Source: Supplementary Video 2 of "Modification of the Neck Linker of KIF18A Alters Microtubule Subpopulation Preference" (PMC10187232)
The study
The authors ask whether phosphorylation of serine 357, in the neck-linker of the motor KIF18A, affects where the motor sits and what it does in dividing human cells. They compare wild-type KIF18A with S357A (cannot be phosphorylated at this site) and S357D (mimics phosphorylation).

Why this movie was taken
It is one of three matching movies (wild-type, S357A, S357D) in which the microtubule-stabilising drug taxol (paclitaxel) is added. It shows live RPE1 cells of the inducible GFP-KIF18A S357A line, about 24 h after siRNA knockdown of endogenous KIF18A and doxycycline induction of the GFP-tagged motor. Paclitaxel was added immediately before imaging (10 µM in the caption; the text says low doses). Single greyscale panel, 11 frames, 320 by 320 pixels; the signal should be GFP-KIF18A S357A. There are no labels, clock or scale bar; frame interval and pixel size are not given for this movie.

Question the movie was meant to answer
Does the distribution of GFP-KIF18A S357A in a mitotic cell change over time after taxol is added, and if so, where?

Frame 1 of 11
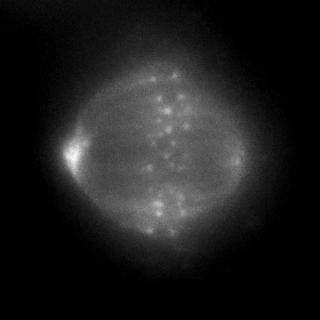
This is a human RPE1 cell in which GFP-KIF18A S357A replaces most of the endogenous motor. KIF18A is a kinesin-8 that walks toward microtubule plus ends. In metaphase it concentrates at the tips of kinetochore microtubules, where it suppresses their growth and shortening, damping chromosome oscillations and keeping chromosomes aligned. Its accumulation depends on its processivity and on tracks that persist long enough to be walked. Taxol binds the microtubule lattice and quiets its dynamics, so the experiment asks whether changing the tracks redistributes a motor that cannot be phosphorylated at S357 in its neck-linker.

The cell appears to be in metaphase with a bipolar spindle. Motor puncta form a band across the spindle equator, and several lie in pairs facing each other across a gap, as expected for plus ends attached to sister kinetochores, though neither kinetochores nor chromosomes are labelled. A diffuse pool fills the spindle region and extends around it. The motor is also strongly concentrated at one end of the spindle, probably its pole, and more weakly at the opposite end; a tilted spindle could contribute to that asymmetry. Because taxol was added just before imaging, this is the nearest available baseline, not strictly an untreated state.

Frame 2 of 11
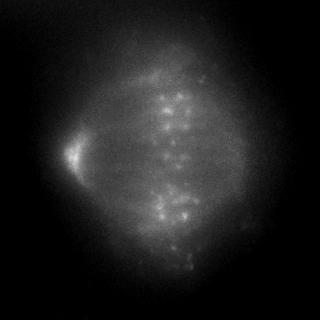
The motor is beginning to appear outside its metaphase band. A few faint GFP-KIF18A S357A puncta now lie beyond the edge of the spindle, one small group past one end of the equatorial band and another spot or two past the opposite end, where none were evident before. They are probably motors that have walked to the plus ends of astral or other non-kinetochore microtubules, which taxol would make longer-lived and so better tracks. Without a tubulin or kinetochore label, displaced kinetochores or a change in focal plane remain possible.

Most of the motor has not left the kinetochore-fibre tips: paired puncta persist across the equator, so chromosomes are probably still bi-oriented, although the outermost pairs have gone from their earlier positions. The strong pole accumulation keeps its crescent shape but loses about a seventh of its peak, while the weaker opposite pole fades further in proportion. That fading could be real loss or spindle tilt, so I would not yet call it redistribution between poles.

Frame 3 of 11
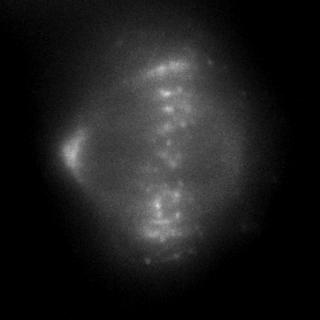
GFP-KIF18A S357A is now building up at the margins of the spindle, flanking the chromosomes. Beyond one end of the metaphase band, a faint haze has become a distinct streak running roughly along the spindle axis. At the opposite end, motor has gathered into short lines and a dense cluster, with a few puncta farther out. An elongated streak suggests motor along a bundle, or at many plus ends lying side by side, rather than at single kinetochores, so non-kinetochore microtubules are probably involved. The outermost kinetochore fibres are a real alternative: KIF18A accumulates on peripheral kinetochore fibres, and a brief taxol treatment promotes its accumulation at fibre ends (PMC6337737). A focus shift could also contribute.

Many kinetochore-fibre puncta remain, but several partners on the side away from the bright pole are dimmer and some pairs are harder to resolve. That could reflect motor leaving those tips, reduced kinetochore tension or focus. The bright pole persists but has lost nearly a third of its starting peak, so polar motor could be one source for the margins, although nothing here traces motor from one to the other.

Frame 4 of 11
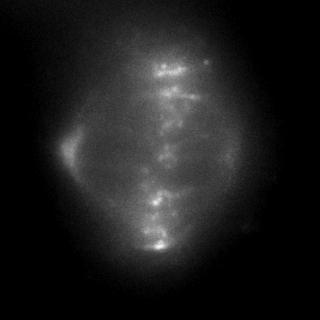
GFP-KIF18A S357A is concentrating into compact lines at the spindle margins while its paired pattern at the equator breaks down. At one end of the metaphase band the broad streak has sharpened into a short, bright bar, and a second line beside it, where separate puncta sat before, now runs across the equator along the spindle axis. At the other end, scattered outlying puncta have given way to a single intense bar at the band's edge. Because these lines cross the plane where sister plus ends should face each other across a gap, the motor is probably on bundled or overlapping plus ends of peripheral spindle microtubules, which now seems likelier than the astral ends I first favoured.

Mid-equator puncta are about as numerous as before, but blurrier, slightly dimmer and less clearly paired. That fits falling tension or some motor leaving kinetochore-fibre tips, though focus still matters. The bright pole keeps dimming and has now lost over 40% of its starting peak, while signal returns at the opposite pole, so that pole's earlier fading was not lasting loss.

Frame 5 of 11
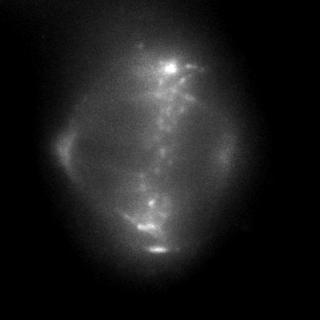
GFP-KIF18A S357A is packing into fewer, denser accumulations at both spindle margins. At one end of the metaphase band, the broad bar has condensed into a single intense focus with a short thin line beside it. The neighbouring line has broken into fainter puncta, so these assemblies are still rearranging. At the other end, the edge bar has become cleaner and a second bar has formed just inside it. A thin oblique streak runs from that inner bar along the spindle's outer edge toward the brighter pole, probably motor on a peripheral microtubule bundle that feeds the bar. The dense focus could be many plus ends drawn together, or a bundle turned partly end-on.

The mid-equator retains only sparse, weak puncta with little clear pairing, which fits continued loss from kinetochore-fibre tips, though focus could contribute. The brighter pole dims again as the opposite one strengthens slightly, so spindle tilt probably explains part of their original asymmetry.

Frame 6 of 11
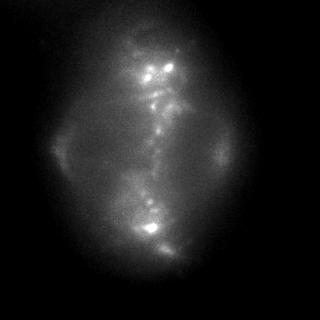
GFP-KIF18A S357A stays concentrated at both spindle margins, but the assemblies holding it keep reorganising. At one end of the metaphase band, where there was a single intense focus, there are now three: two close together and one apart. The single focus may have split, or separate bundles may have swung into view. Just inside them, a thin line now runs roughly along the spindle axis, probably motor along another microtubule bundle. At the other end, the inner bar has compacted into the brightest focus there, while the outer bar has dimmed and tilted and the oblique streak is gone, so that putative feeder track was short-lived or left focus.

Condensation into fewer accumulations, as I described last time, is therefore not one-way. Mid-equator puncta also stop declining: a few are sharper, but in a loose single file rather than facing pairs, so some motor probably remains at kinetochore-fibre tips. The pole asymmetry has reversed: the crescent pole, dominant at the start, is now the weaker of the two, while its partner has brightened for the third frame running. Opposite trends at the two poles are what a tilting spindle would give, so not all of the crescent's loss need be motor leaving.

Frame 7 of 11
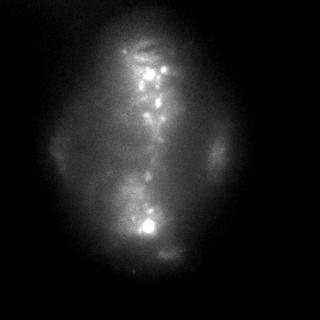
GFP-KIF18A S357A accumulates further at both spindle margins, leaving the middle of the equator nearly bare of sharp puncta. At one end of the metaphase band, two neighbouring foci have given way to a large, intense cluster with smaller puncta around it, while faint streaks fan out beyond. These are probably motors on several peripheral microtubule bundles, with many plus ends gathered in the cluster. At the other end, the inner bar has rounded into one very bright focus as the outer bar fades, either through motor transfer or a change in bundle orientation or focus. Haze rises around both margins, so some added motor may lie out of focus.

Near the large cluster, several puncta again form two loose files across a gap. If these are sister kinetochores, some kinetochore-fibre tips still hold motor, so the earlier loss of pairing was probably partly chromosome movement or focus. The crescent-shaped pole fades further, but the opposite pole holds its recovered signal and is now clearly the stronger, so motor has not been stripped from both poles alike.

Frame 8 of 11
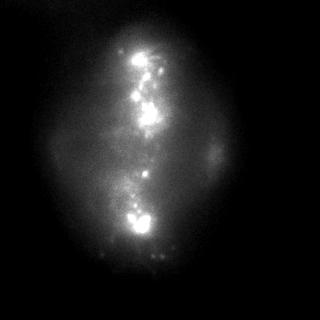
GFP-KIF18A S357A is now merging into large aggregates that reach inward from the margin, so the build-up is no longer only peripheral. At one end of the metaphase band, the two loose files of puncta have given way to a big, irregular cluster. Farther out, last frame's cluster has shrunk to a thin chain, while a new intense focus sits where faint streaks fanned out. Plus ends of neighbouring bundles are probably being drawn together, with more motor arriving, though bundles may also be rotating into focus. This weakens my reading of those files as stable sister kinetochores.

At the other margin, the single focus has become a lobed cluster, trailed by small puncta, while the outer bar is reduced to faint spots. One mid-equator punctum sharpens, but the middle remains nearly bare.

The crescent pole is almost lost in haze, and the opposite pole, which had been holding, now begins to dim as well. Bleaching alone would not brighten the equatorial clusters, so plus-end-directed transport or recruitment of diffuse motor probably contributes.

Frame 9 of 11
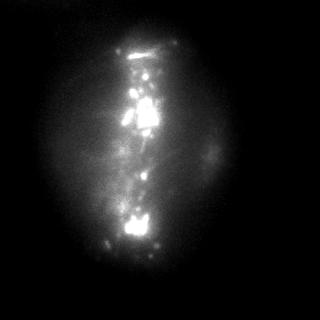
GFP-KIF18A S357A continues to pool in the large aggregates, which are growing and taking on blocky, straight-edged outlines. The inward-reaching cluster is larger and sharper, with a new oblique rod lying against its side facing the crescent pole. At the other margin, the lobed cluster has become a broad mass with short prongs pointing toward the mid-equator. Straight edges, rods and prongs suggest motor coating packed microtubule bundles rather than a shapeless protein aggregate, although sharper focus could exaggerate them and saturation hides how much motor was gained.

The round focus at the outermost edge is replaced by a bar along the spindle axis, supporting the idea that some foci are bundles seen nearly end-on. A thin strand now leaves the large cluster along the equator instead of toward a pole, probably a bundle no longer held in normal spindle alignment.

The mid-equator is starting to refill: the bright punctum persists, and hazy patches of motor, probably out of focus, brighten beside it on the crescent side. The crescent pole is lost in haze and the opposite pole keeps dimming, while the few spots beyond the margins show that the more distant pool is small.

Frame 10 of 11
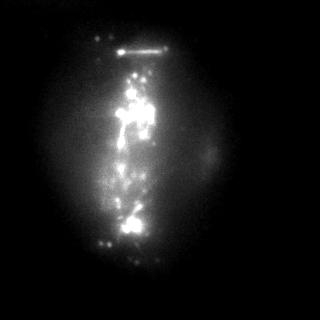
GFP-KIF18A S357A now marks what looks like a single peripheral bundle with a loaded tip. At the outermost margin, the bar has become a longer, thinner, straight line along the spindle axis, ending in a bright focus on the side facing the crescent-shaped pole. A plus-end-directed motor that walks along a stable track and dwells at its end could produce this. Most microtubules in the bundle would then point toward the crescent side, coming from the opposite half-spindle or from no pole at all. A weak spot at the other end could mark a few of reverse polarity, and rotation into focus may explain some of the lengthening.

The large aggregate has joined the neighbouring oblique rod and lost its blocky outline, sending a knob-ended rod along the equator. The other marginal cluster has rounded, with one prong ending in a small knob.

Motor is also filling the mid-equator, where a row of bright puncta and short rods on the crescent side faces a fainter row across the band. Many now stand out from their surroundings more strongly than the mid-equator puncta did at the start. The persistent single punctum is still there but dimmer. Added motor at kinetochore-fibre tips, other bundled plus ends or sharper focus could explain the gain.

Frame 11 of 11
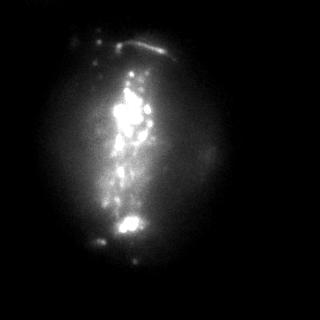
GFP-KIF18A S357A now occupies most of the equator, while the outermost microtubule bundle has bent. The straight line bows outward in an arc, perhaps buckled under compression or guided by the cell cortex. Its focus on the side facing the crescent-shaped pole has dimmed and a bright spot lies near the other end, with a faint tail beyond. One loaded tip thus no longer defines its polarity, and last frame's reading was too firm: the bundle may be mixed, or its ends may have shifted focus.

The large aggregate, which sits well inside the original equatorial band, has become more continuous, with separate puncta along its side away from the crescent pole. The other cluster has lost its knobbed prong and compacted. Between them the mid-equator holds its strongest signal of the movie, as puncta within a bright haze; some are probably kinetochore-fibre tips.

Over the movie, S357A motor shifts from the poles and diffuse spindle pool into the equatorial band, whose share of the total signal rises from about 47% to 75%. It first gathers at the margins, then in large assemblies inside the band. They probably form on taxol-stabilised plus ends, of kinetochore fibres, other bundles or both. The band and the remaining visible pole stay about the same distance apart, and no two sets of puncta separate toward the poles, so there is no visible anaphase. This movie alone cannot show whether S357 matters.

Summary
KIF18A walks toward microtubule plus ends and accumulates where tracks persist. The tips of kinetochore microtubules are its usual site, where it damps chromosome movement. At frame 1, just after taxol addition, GFP-KIF18A S357A forms paired equatorial puncta, a strong pool at one probable pole, a weaker one opposite, and a diffuse spindle-wide signal. By frames 2–4 motor appears beyond the equatorial band and gathers into bars at its two ends, while the paired pattern blurs. In frames 5–7 these bars split, merge and round into foci, and the mid-equator becomes sparse. The first pole fades steadily, but the other brightens again until frame 7 and becomes the stronger. In frames 8–11 large saturated clusters grow inside the band, the mid-equator refills more brightly than at the start, both poles fade, and an outer line lengthens, then bends. Taxol probably gives the motor longer-lived plus ends, on kinetochore fibres, other bundles or both; microtubules are unlabelled. Anaphase is not seen. Without a frame interval, timing is known only by frame.

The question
Yes: S357A redistributes, toward the equator. The equatorial band's share of the total signal rises from about 47% in frame 1 to 75% in frame 11, while total signal falls by about a fifth. The gain appears first as marginal bars (frame 4), then as clusters inside the band (frames 8–11), and finally across the mid-equator (frames 10–11); only a small pool lies farther out. The movie answers partly. The change in pattern is clear, but this is one cell, without a tubulin or kinetochore marker or a vehicle control, so tilt, focus and the identity of the binding sites remain uncertain. Saturation makes the late share a minimum. In the matching movies, one cell each, wild-type motor also gains at the equator, by less (about 39% to 49%), and S357D starts with motor already in lines across the equator and shows no rise (about 48% to 47%). That fits a phosphorylation-sensitive response, but single cells with different starting patterns cannot establish it.

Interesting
1. The poles fade on different schedules (frames 1, 6, 7, 11). One falls throughout; the other drops, recovers to frame 7, then falls as the clusters grow. Tilt could explain the opposite trends, and release of polar motor to plus ends the shared late loss. I am confident of the schedule, unsure of the transfer. Photoactivating polar KIF18A and measuring signal through full z-stacks would test it.

2. Motor builds at both margins before the middle, which thins, then refills (frames 4–11). Peripheral kinetochore fibres may load first: shorter-neck-linker KIF18A accumulates on peripheral but not central fibres, and taxol promotes accumulation at fibre ends (PMC6337737). Non-kinetochore bundles may instead offer more free plus ends. The order is fairly clear, the cause a guess. Tubulin and kinetochore imaging, with a motor-dead mutant, would separate these.

3. An outer bar lengthens and bends while its brightest spot changes from the end facing the initially bright pole to the other end (frames 9–11). It could be a buckled or cortex-guided bundle, possibly of mixed polarity. I am confident of the bend, not of the polarity. Labelled tubulin, a membrane marker and fast volumetric tracking would test this.

